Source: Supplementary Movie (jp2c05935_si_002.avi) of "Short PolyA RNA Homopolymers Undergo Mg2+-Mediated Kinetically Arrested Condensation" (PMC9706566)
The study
The authors work in a test tube, without cells. They add magnesium to short synthetic RNAs, mainly a chain of 20 adenosines (rA20), and examine the condensates (droplets) that form and their material properties.

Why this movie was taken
Two batches of rA20 droplets were made separately, each with a trace (about 1 µM) of one dye-labelled rA20: FAM-rA20 (green) or Cy3-rA20 (magenta). Apart from the dye, the RNA is the same. According to the figure legend, the green batch went onto the cover glass first and the magenta batch was added on top later; the methods text gives the opposite order. The matching figure used 0.5 mg/mL rA20, 80 mM Mg2+ and 50 mM Tris-HCl, pH 7.5; the movie is probably the same. Single confocal view close to the cover glass, room temperature, one image per minute, printed clock 0 to 69 min. Scale bar 10 µm.

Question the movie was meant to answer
When the two droplet populations share the same glass, how do droplets behave on contact, and how are the two labels distributed over time?

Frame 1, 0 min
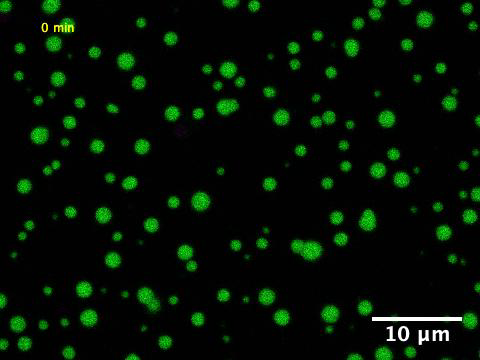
Short adenosine chains have separated here into RNA-rich droplets within an RNA-poor solution. Each rA20 is a flexible polyanion; Mg2+ neutralises and probably bridges its phosphates, so strands can approach one another. Adenine has no Watson-Crick partner here, so base stacking and other weak contacts probably add cohesion, as simulations of even shorter RNAs suggest [PMC11785085]. No protein or energy source takes part. FAM-rA20 and Cy3-rA20 are trace reporters of two chemically matched batches, so the labels can reveal two separate processes: coalescence, in which surface tension rounds touching droplets against their viscosity, and strand exchange, either inside a merged droplet or through the surrounding solution.

At 0 min the FAM batch occupies the glass as mostly round droplets, up to about 2 µm wide, and the dark solution between them shows that labelled RNA is strongly concentrated in the condensate. The round outlines suggest a liquid that has relaxed, or at least did so while forming. Several touching pairs keep a waist or an elongated outline, so they may be fusing slowly or have stalled; one frame cannot say which. Cy3-rA20 is almost absent, apart from a faint patch among the FAM droplets, probably a Cy3 droplet still above focus. That fits FAM being loaded first, with mixing scarcely begun.

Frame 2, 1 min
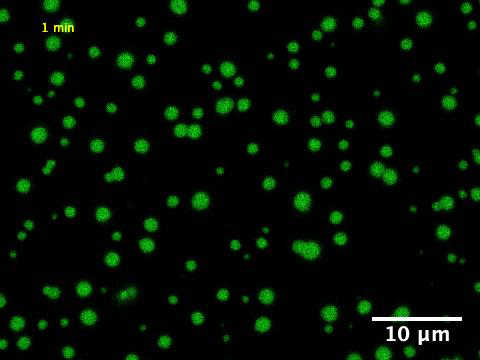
Droplets are meeting faster than they round up, so contact and coalescence are separate steps here. To the left of the scale bar's end, above it, a large droplet moved about 1 µm to touch its neighbour, and both still bulge on either side of a neck. Several other new pairs also appear, some of them joined by droplets new to this plane that probably settled from above or drifted along the glass. Most droplets stayed put, suggesting that some adhere to the cover glass while others remain mobile.

Fusion looks slow but perhaps not stalled. The large pair already joined at 0 min has kept its waist over a full minute, while one elongated droplet near the centre now looks rounder, although a separate droplet beside it makes its identity uncertain. High viscosity relative to surface tension, or pinning to the glass, could both delay relaxation.

Cy3 droplets are still not evident. FAM droplets now occupy the site of the faint Cy3 patch, so my reading of it as a Cy3 droplet about to settle is unsupported, and mixing cannot yet be judged.

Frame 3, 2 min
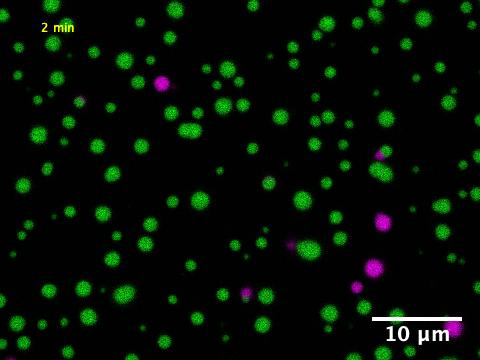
The touching FAM droplets are now coalescing as viscous liquids. The large pair left of the scale bar's end, above it, has gone from two lobes to a lozenge with only a shallow waist. The pair that kept its neck earlier is now a smooth oval, and several smaller pairs have become single, nearly round droplets. Surface tension is therefore outpacing any pinning to the glass, with relaxation taking about a minute or more for droplets near 2 µm. This corrects my suggestion that pairs may have stalled.

Cy3 droplets have also arrived, several at once and already round, probably settling from above, which supports FAM being loaded first. Most lie free between FAM droplets, but a small one abuts a FAM droplet just above the lozenge, and another meets a small FAM droplet low in the field. In both, the labels remain on separate sides. Either fusion has barely begun or the droplets merely overlap in depth. Isolated droplets keep their own label, so exchange through solution is not evident yet.

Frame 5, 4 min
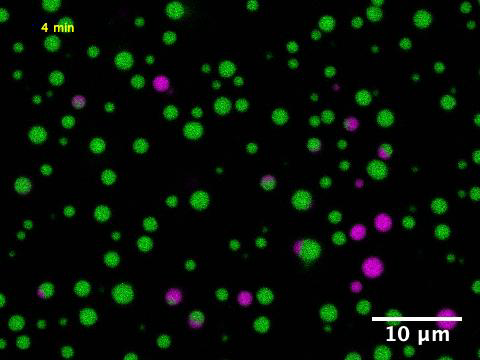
Merged droplets are rounding up faster than their RNA mixes. The FAM lozenge is now round, so surface tension relaxes droplets of this size within a few minutes. The FAM-Cy3 pair just above the lozenge has also drawn into nearly one rounded outline, yet its two halves stay distinct, which favours true fusion over the depth overlap I left open. Several newer contacts look similarly two-sided. The FAM droplet that was an oval, near the centre, met a small Cy3 droplet at 3 min, which made it longer again; the Cy3 now forms a cap that bulges less. A few small FAM droplets persist as fringes on newly arrived Cy3 ones.

Since the two RNAs are chemically alike, there is probably no interfacial tension between the halves, leaving mainly strand diffusion to erase the boundary. A border surviving about two minutes across roughly 2 µm suggests diffusion of order 0.01 µm²/s or less, probably because Mg2+ bridges and stacking keep catching each strand. More speckled droplets may be partly mixed or overlapping in depth. Isolated neighbours still keep their own label.

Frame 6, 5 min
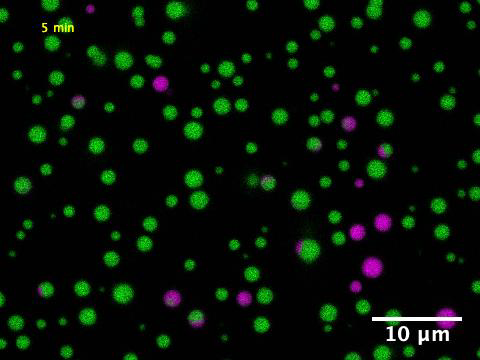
FAM and Cy3 regions still lie side by side inside merged droplets, and nothing here yet shows strands crossing the border. The two-sided pair I have been following keeps nearly its full contrast. The large FAM droplet near the centre has rounded further and carries a flatter but still sharp Cy3 cap, so flow is running ahead of mixing.

Some smaller merged droplets do look more even. A Cy3 droplet that carried a FAM fringe, above and left of the two-sided pair, is now nearly uniform, another low in the field left of centre looks similar, and the Cy3 cap on a mid-sized FAM droplet near the centre has paled. Diffusion could do this, but the focal plane also seems to have moved toward the glass this minute, since tiny FAM droplets brightened, so a lobe lying on top could drop out of view without any strand moving. Mixing over 1-2 µm is therefore neither shown nor excluded, and the limit from the 4-min borders stands.

FAM droplets are still arriving, some blurred as if descending, and several form fresh doublets. Isolated droplets keep their own label, so exchange through solution remains undetected.

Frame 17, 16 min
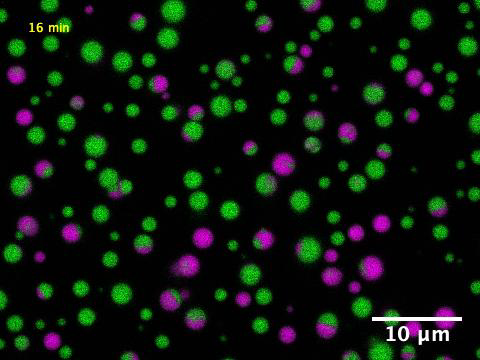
Droplets still flow together within minutes, but their strands hardly mix. Cy3 droplets have kept settling, so two-sided droplets are now common. Near the centre, a Cy3 and a small FAM droplet in contact at 15 min share one rounded outline by 16 min, while their labels stay apart. The old two-sided pair and the Cy3 cap on the large FAM droplet have kept their borders for over ten minutes, so diffusion is probably near 0.001 µm²/s or less.

Speckled droplets are a poor guide to mixing. In one just right of centre the Cy3 share rises and falls as the focal plane creeps away from the glass and returns about every five minutes, so its FAM and Cy3 regions are probably stacked in depth, not blended. The border in the old pair has meanwhile swung by about 30°, so some droplets also turn slowly as whole bodies. Flow can carry whole patches together, whereas mixing requires each strand to escape its Mg2+-mediated and stacking contacts.

Isolated droplets keep their own label and tiny ones persist, so transport through solution seems minor.

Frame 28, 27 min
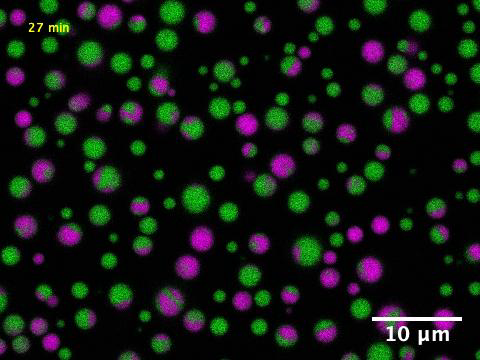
The droplets keep gathering RNA by coalescence, and each fusion adds a patch instead of blending in. Left of centre, two FAM droplets that were separate at 16 min had joined by 22 min into a short rod with a Cy3 cap and rounded up by about 25-27 min, giving a relaxation time of a minute or two for a droplet about 3 µm wide. The cap shrank meanwhile, probably because flow carried it out of the focal plane, since diffusion has been too slow to erase it.

Above and to the left, a lobed cluster of FAM and Cy3 droplets became one round body by 24 min, its patches still distinct at 27 min. A smaller droplet keeps a Cy3 band between FAM ends throughout 22-27 min, and the large FAM droplet right of centre keeps its Cy3 side. Strands therefore probably travel together during flow but rarely swap neighbours, perhaps because their Mg2+-mediated contacts and stacking are long-lived.

Close but separate neighbours mostly stay put, probably held by the glass, so new fusions depend largely on arriving droplets.

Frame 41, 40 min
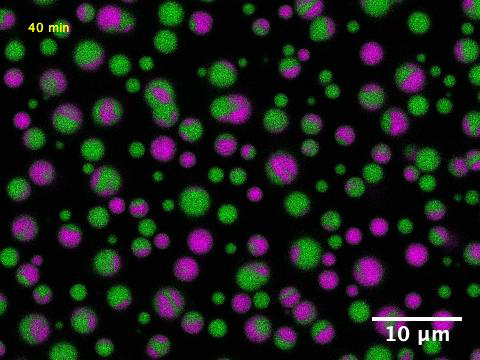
Fusions are now setting off further fusions, because a merged droplet reaches neighbours that its parts did not. Above centre, a Cy3 droplet took up a small FAM neighbour at 36 min, rounded into a larger body by 37, met the adjacent FAM droplet at about 38, and forms one capsule at 40 min. This qualifies my 27-min view that new fusions depend largely on arrivals. Arrivals still contribute: some land already two-sided, so droplets probably also fuse above the glass.

The strands still barely mix. The capsule's border remains sharp, and left of it a cluster of FAM and Cy3 droplets joined and rounded by about 37 min, leaving a Cy3 band between FAM sides. A thin FAM stripe in a droplet low in the field has kept its direction and its apparent width of about 0.6 µm from 27 to 40 min, so diffusion is probably well below 10⁻⁴ µm²/s.

Exchange through solution is slow but may have become visible. A Cy3 droplet standing alone since early on has nearly doubled its faint FAM rim signal since 4-8 min, evenly all round, while its core stays Cy3. Strands probably leave and join at droplet surfaces, though FAM droplets too small to resolve could also land there.

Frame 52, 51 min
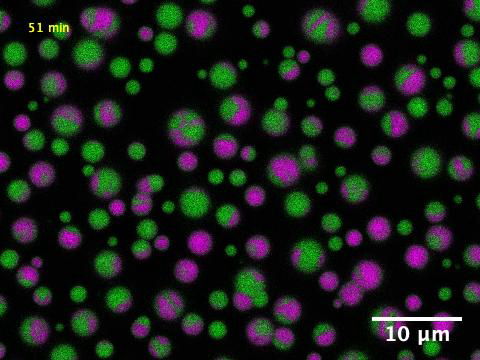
The droplets are still liquid after 50 minutes, and they coalesce while their strands stay almost unmixed. Above left of centre, the FAM-Cy3 cluster took in two neighbours, one mostly Cy3. The resulting body was lobed at 46 min and nearly round by 48-49, almost 5 µm wide. A smaller FAM-Cy3 pair near the centre, touching at 46-47 min, rounded by 50-51. Relaxation still takes roughly 0.7 min per micrometre of droplet width, as it did in the first 20 minutes, so the condensate shows no obvious hardening with age.

The 40-min capsule is now round but still two-sided, and a large merged droplet near the top keeps narrow FAM and Cy3 layers. The thin FAM stripe low in the field was still clear at 49 min, supporting very slow strand exchange inside droplets. Borders softened across the field together at 50 min, which suggests a focus shift rather than mixing.

Below centre, one larger FAM droplet now joins both its neighbours, another fusion cascade. Tiny isolated FAM droplets keep their width, so ripening through solution remains undetected, although the FAM rims on isolated Cy3 droplets have strengthened a little further.

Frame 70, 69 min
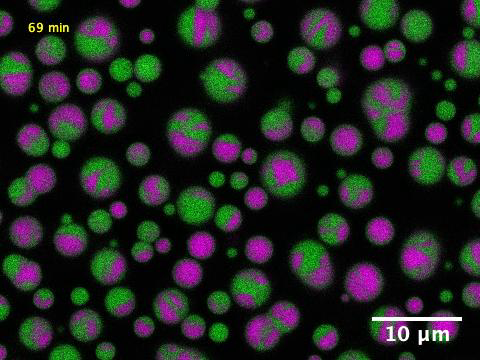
Coalescence has coarsened the droplets over 18 minutes, into bodies up to about 5 µm wide, while their RNA stays patchwork. At upper right, a lobed FAM-Cy3 cluster reached the two-sided droplet below it at 65-66 min; their neck widens but a waist remains at 69. Below centre, a FAM droplet and a mostly Cy3 neighbour, just touching at 65 min, are now one egg-shaped body. Larger droplets need several minutes to round, as viscous relaxation predicts; scaled to width the rate is close to the earlier one, so this need not mean hardening.

Narrow stripes in the large top droplet are still sharp, and the thin FAM stripe low in the field has kept its width since 27 min with only a modest loss of contrast, which puts diffusion near 10⁻⁵ µm²/s or less. Stripes and the central droplet's angular Cy3 patch have not rounded up, arguing against immiscible labels with tension between them. Probably this is simply a very viscous liquid: surface tension moves whole regions in minutes, whereas strands would need hours to diffuse across micrometres.

Small isolated FAM droplets persist without narrowing, yet isolated Cy3 droplets now carry a clearer FAM rim around a Cy3 core. Solution therefore probably swaps strands at surfaces without feeding large droplets from small ones.

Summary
Short adenosine strands, probably held together by Mg2+ bridging and adenine stacking, form RNA-rich droplets without protein or an energy source. FAM droplets occupied the glass at 0 min. Cy3 droplets appeared from 2 min, probably by settling, which supports FAM being loaded first. Touching droplets coalesced throughout, relaxing in roughly 0.7-0.8 min per micrometre of droplet width both early and late, so no hardening was evident. Fusions also triggered further fusions as merged bodies reached their neighbours (36-40 min). The widest round droplets grew from about 2 to almost 5 µm, fed by arrivals and by fusion.

Their strands lagged far behind. FAM and Cy3 regions stayed side by side as caps, bands and stripes, some for tens of minutes. Apparent blending in small droplets, as at 5 min, largely followed shifts of the focal plane. The system behaves as a viscous liquid in which surface tension moves whole regions in minutes, while strands probably need hours to diffuse across micrometres.

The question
On contact, the two populations fuse and round up, but their labels stay largely segregated for the rest of the hour. The movie answers this clearly for fusion and persistent segregation. The 2-4 min frames show first FAM-Cy3 contacts rounding; 16 and 40 min show sharply two-sided droplets; 69 min shows large patchwork ones. It answers only partly how fast the labels mix. A FAM stripe about 0.6 µm wide did not broaden from 27 to 69 min, which suggests diffusion near 10⁻⁵ µm²/s or less, but one optical plane cannot fully separate partial mixing from overlapping layers, focus or bleaching. Separate droplets exchange little: isolated FAM droplets stay FAM-rich, and isolated Cy3 droplets gain only a faint FAM rim.

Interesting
1. Tiny FAM droplets survive beside much larger ones for over an hour without narrowing. Coarsening therefore seems to run on fusion and settling, with little ripening. Fairly confident, although focus limits size measurements. Test: track isolated droplets in z-stacks for hours and measure RNA in the dilute phase.

2. Successive fusions stack regions into stripes, still sharp at 69 min in several large droplets. Fusion flow probably stretches and rearranges material with little stirring, and relaxation time rises with droplet width as for a simple viscous body, even though strands hardly move. Moderately confident. Test: fast three-dimensional imaging of tweezer-driven fusions, with photobleaching inside droplets across Mg2+ concentrations and RNA lengths.

3. Isolated Cy3 droplets slowly acquire an even FAM rim and lose Cy3 there, without growing and with their cores almost unchanged. Strands probably swap at the surface through solution, then advance inward very slowly. Settling of unresolved FAM droplets could contribute. FAM on opposite sides of the central angular Cy3 patch at 69 min has a simpler main source, FAM-rich partners that joined at about 29 and 59 min. Moderately confident for the rim, less for its cause. Test: swap dyes and loading order, and add labelled RNA to finished unlabelled droplets while imaging in three dimensions.

